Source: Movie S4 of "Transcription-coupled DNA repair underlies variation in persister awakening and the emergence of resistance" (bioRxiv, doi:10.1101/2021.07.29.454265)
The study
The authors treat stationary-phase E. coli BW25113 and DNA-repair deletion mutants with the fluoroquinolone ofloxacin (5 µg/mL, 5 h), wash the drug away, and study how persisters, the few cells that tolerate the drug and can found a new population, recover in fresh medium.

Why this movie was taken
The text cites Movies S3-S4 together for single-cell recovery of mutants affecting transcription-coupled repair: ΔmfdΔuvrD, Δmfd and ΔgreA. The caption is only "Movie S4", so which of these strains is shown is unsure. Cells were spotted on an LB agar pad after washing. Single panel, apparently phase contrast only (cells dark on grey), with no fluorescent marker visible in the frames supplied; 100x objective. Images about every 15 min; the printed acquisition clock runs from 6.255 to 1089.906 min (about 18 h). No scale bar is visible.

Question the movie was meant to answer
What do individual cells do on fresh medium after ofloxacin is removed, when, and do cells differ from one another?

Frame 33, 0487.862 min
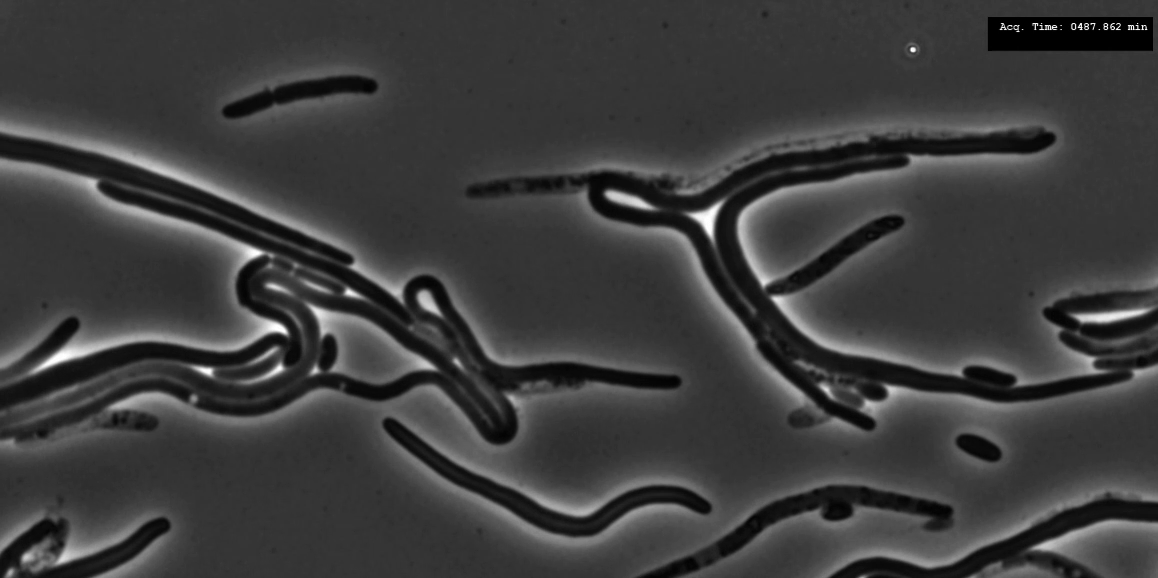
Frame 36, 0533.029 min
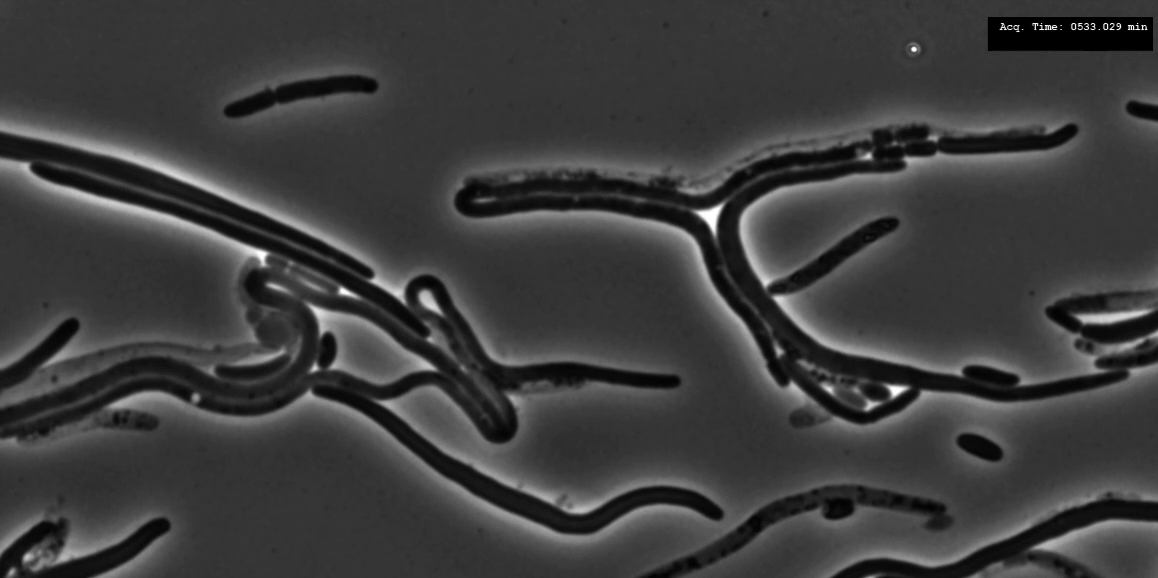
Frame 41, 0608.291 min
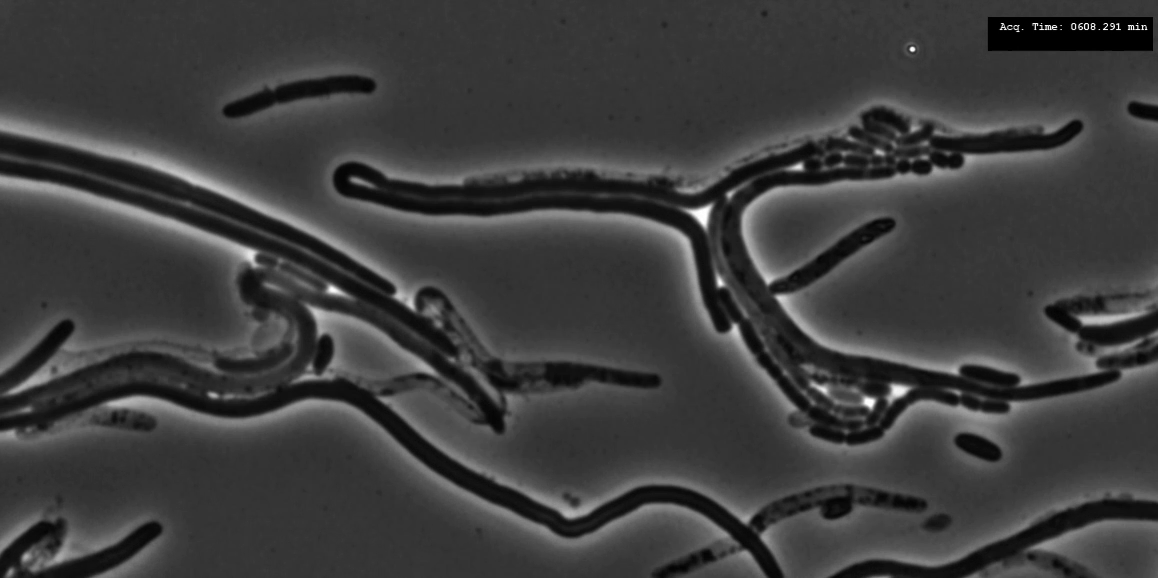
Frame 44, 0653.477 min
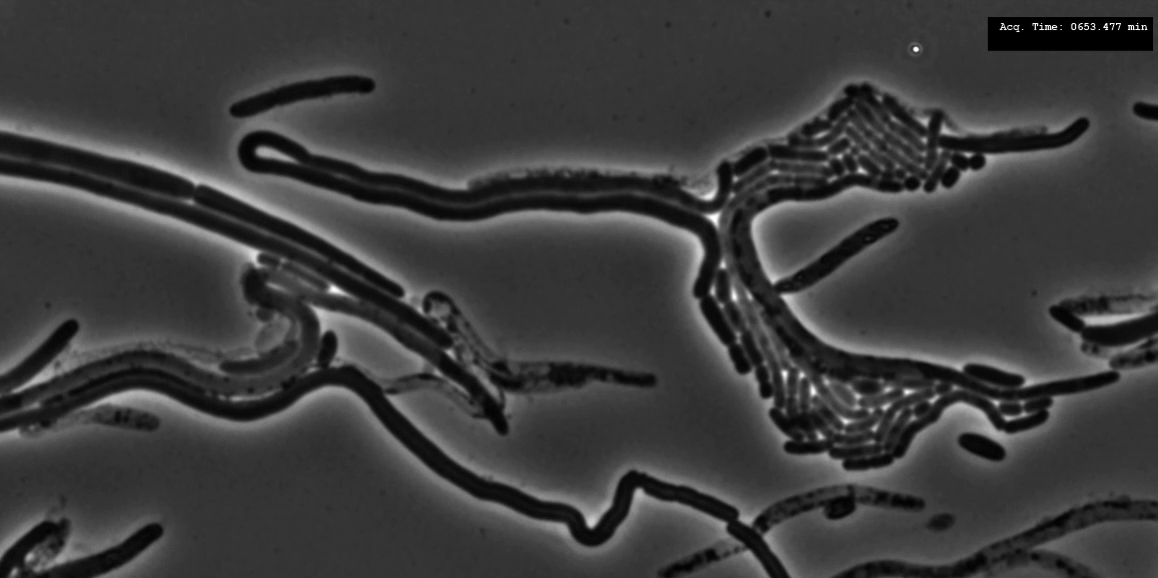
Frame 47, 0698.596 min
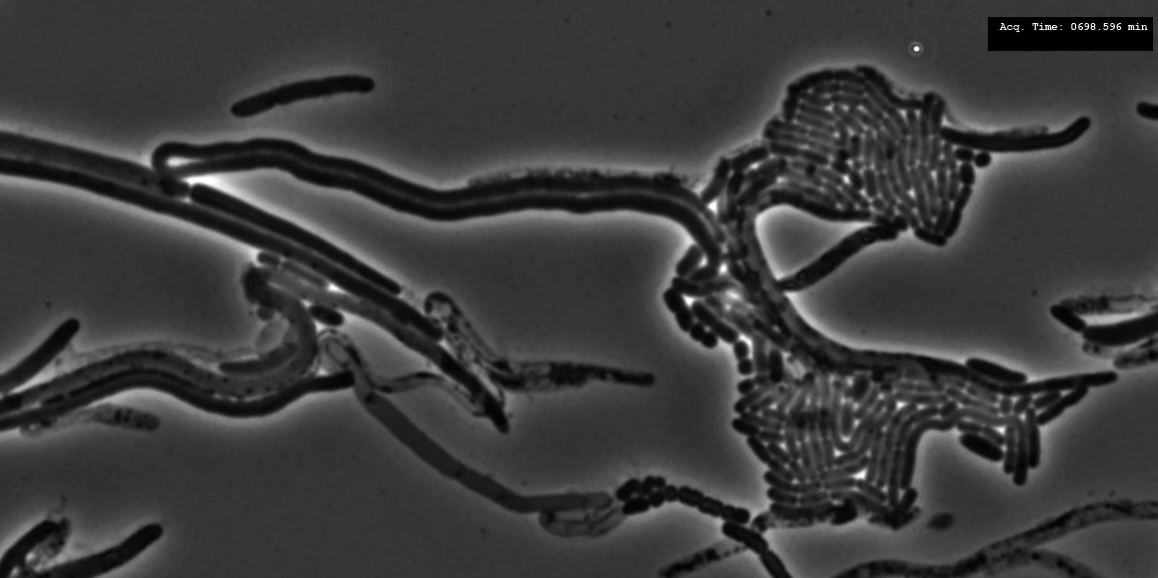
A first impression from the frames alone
One filament divides at both ends while its middle elongates undivided and later lyses. The two ends are cut into rods that multiply from about 518-653 min, while the hairpin loop keeps advancing with no visible septum until about 743-758 min, and much of it then fades. Early on these regions were one long body. SulA is a soluble protein, so a cell-wide SOS block alone does not easily give division only near the ends. Either early septa isolated the regions, or division was licensed locally by segregated nucleoids, Min patterning or local repair. The middle may hold the unsegregated or unrepaired DNA, so ends that bud off would be saved; that is a guess.

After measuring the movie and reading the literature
Recovering filament sheds rods near its ends
After the antibiotic is removed, one very long E. coli cell first cuts off normal-sized daughters near its two ends, while its long folded middle keeps growing apparently uncut for about four more hours and then largely fades; division of filaments near their ends is already known.

The cause was not testable: the movie has no nucleoid, Z-ring, Min or SOS marker, and the whole pattern is seen in one filament.

A bacterium that stops dividing under DNA damage becomes a long filament with many chromosome copies. On recovery it must choose where to cut first. The first reader saw one Movie S4 filament divide at its ends while its middle did not, and asked whether division was licensed locally.

The core holds. The hairpin follows by eye from one short cell to a loop at frames 29-30, with a midline of about 676 px at frame 30 and 994 px at frame 34. The first visible cuts come at 488-503 min, at 0.16 and 0.87 of its length. The trace alone also dips inside the middle, where filaments touch, so the cuts rest on image plus trace. The middle then lengthens to about 1270 px by 729 min with no clear septum in its straight arms, though weak septa overlap in brightness with plain body. It breaks at 729-744 min and much of it fades; a long dark piece remains.

Two corrections matter. The cutting front moves inward, so the middle is the stem releasing rods, not a separate domain. And the right pole piece, about 130 px, shows no division after being cut off. 'Ends saved, middle discarded' is too simple. Colony growth stops at about 774 min, and the loop's dark area starts to fall one or two frames earlier, so the fading need not reflect the filament's own DNA.

Counts are small. Two of two long filaments were first cut near both ends: this one, and one in S3 at 0.23 and 0.84. The S3 middle divided and lived, so a fading middle is one of two. One short S1 cell divided near its middle. S2 was too crowded.

The paper scores when, not where, division occurs. Fig. 2A marks two planes in a wild-type filament, one near an end and one in a fold I could not place. Figs 3-6 and the supplement legends do not address it.

The nearest paper opened reports that about 75% of first divisions in uropathogenic filaments lie away from midcell, mainly toward the poles; ciprofloxacin filaments bud at tips. A 2023 paper on successive asymmetric divisions of filaments could not be read. I judge this an ordinary asymmetric recovery (about 80%). Whether fates along a filament follow local repair is open; nucleoid and Z-ring labels could tell.

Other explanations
(1) The two stacks come from different filaments (about 5% for both stacks). AGAINST: continuous midline end to end at f30-34. FOR: neighbours overlap and some later rods may be theirs.
(2) Thin early septa had already sealed the ends (about 15%). AGAINST: none visible before f33, and the middle keeps shedding from its own new ends. FOR: phase contrast at 15 min, with overlapping grey levels for septa and plain body, cannot exclude them.
(3) Unrepaired DNA stays in the middle and the ends are saved (about 12%). FOR: much of the middle fades, starting 1-2 frames before colony growth stops. AGAINST: the right pole piece is itself arrested, parts of the middle stay dark, the S3 middle lives, and fading mostly overlaps the growth stop.
(4) Bending or crowding delays cutting in the loop (about 10%, may add to the main one). FOR: the uncut part is the folded part. AGAINST: straight arms are uncut too, and the unfolded S3 filament also starts near its ends.
(5) Artefact (under 3%): drift is a few px per frame; brightness or focus changes only at about f8-10, f45, f52 and f59-60.

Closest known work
Nearest opened: PMC9233674 (passages): UPEC filaments on LB-agarose; about 75% of FtsZ-labelled first divisions away from midcell and mainly toward the poles; daughters divide again quickly; some filaments lyse. Same: early cuts toward the poles, serial shedding. Differs: infection filaments, no drug; the passages read do not describe one stem that sheds and then fades.
PMC9839882 (passages): E. coli under sub-MIC ciprofloxacin buds repeatedly, mainly at filament tips, giving short daughters that divide normally. Differs: drug present, no persister recovery.
PMC10410211 (passages): DNA-free tip buds carrying misfolded protein under ciprofloxacin. Differs: the rods here multiply.
Not read: Bos 2015 PNAS (PMC4291622) and Cayron 2023 Mol Microbiol, 'Bacterial filaments recover by successive and accelerated asymmetric divisions' (title seen; not found). The latter may already contain this result. Raghunathan 2020 and Wehrens 2018 are leads from memory, not found.
Left as new: at most the same behaviour in recovery from ofloxacin, with an arrested pole piece and a fading stem, in one filament.

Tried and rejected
Automatic midlines failed before f30 and strayed at f29 and f40-42, so early lengths were dropped. Width or intensity dips as an automatic septum count were rejected because contacts and bends give false dips inside the middle. The loop scan covers straight arms only, not the bend or the last ~100 px. A second, upper S3 filament was checked to f68 for a further first-cut position; rods of its neighbour lie against it, so it was not scored. The bottom S4 filament leaves the frame.

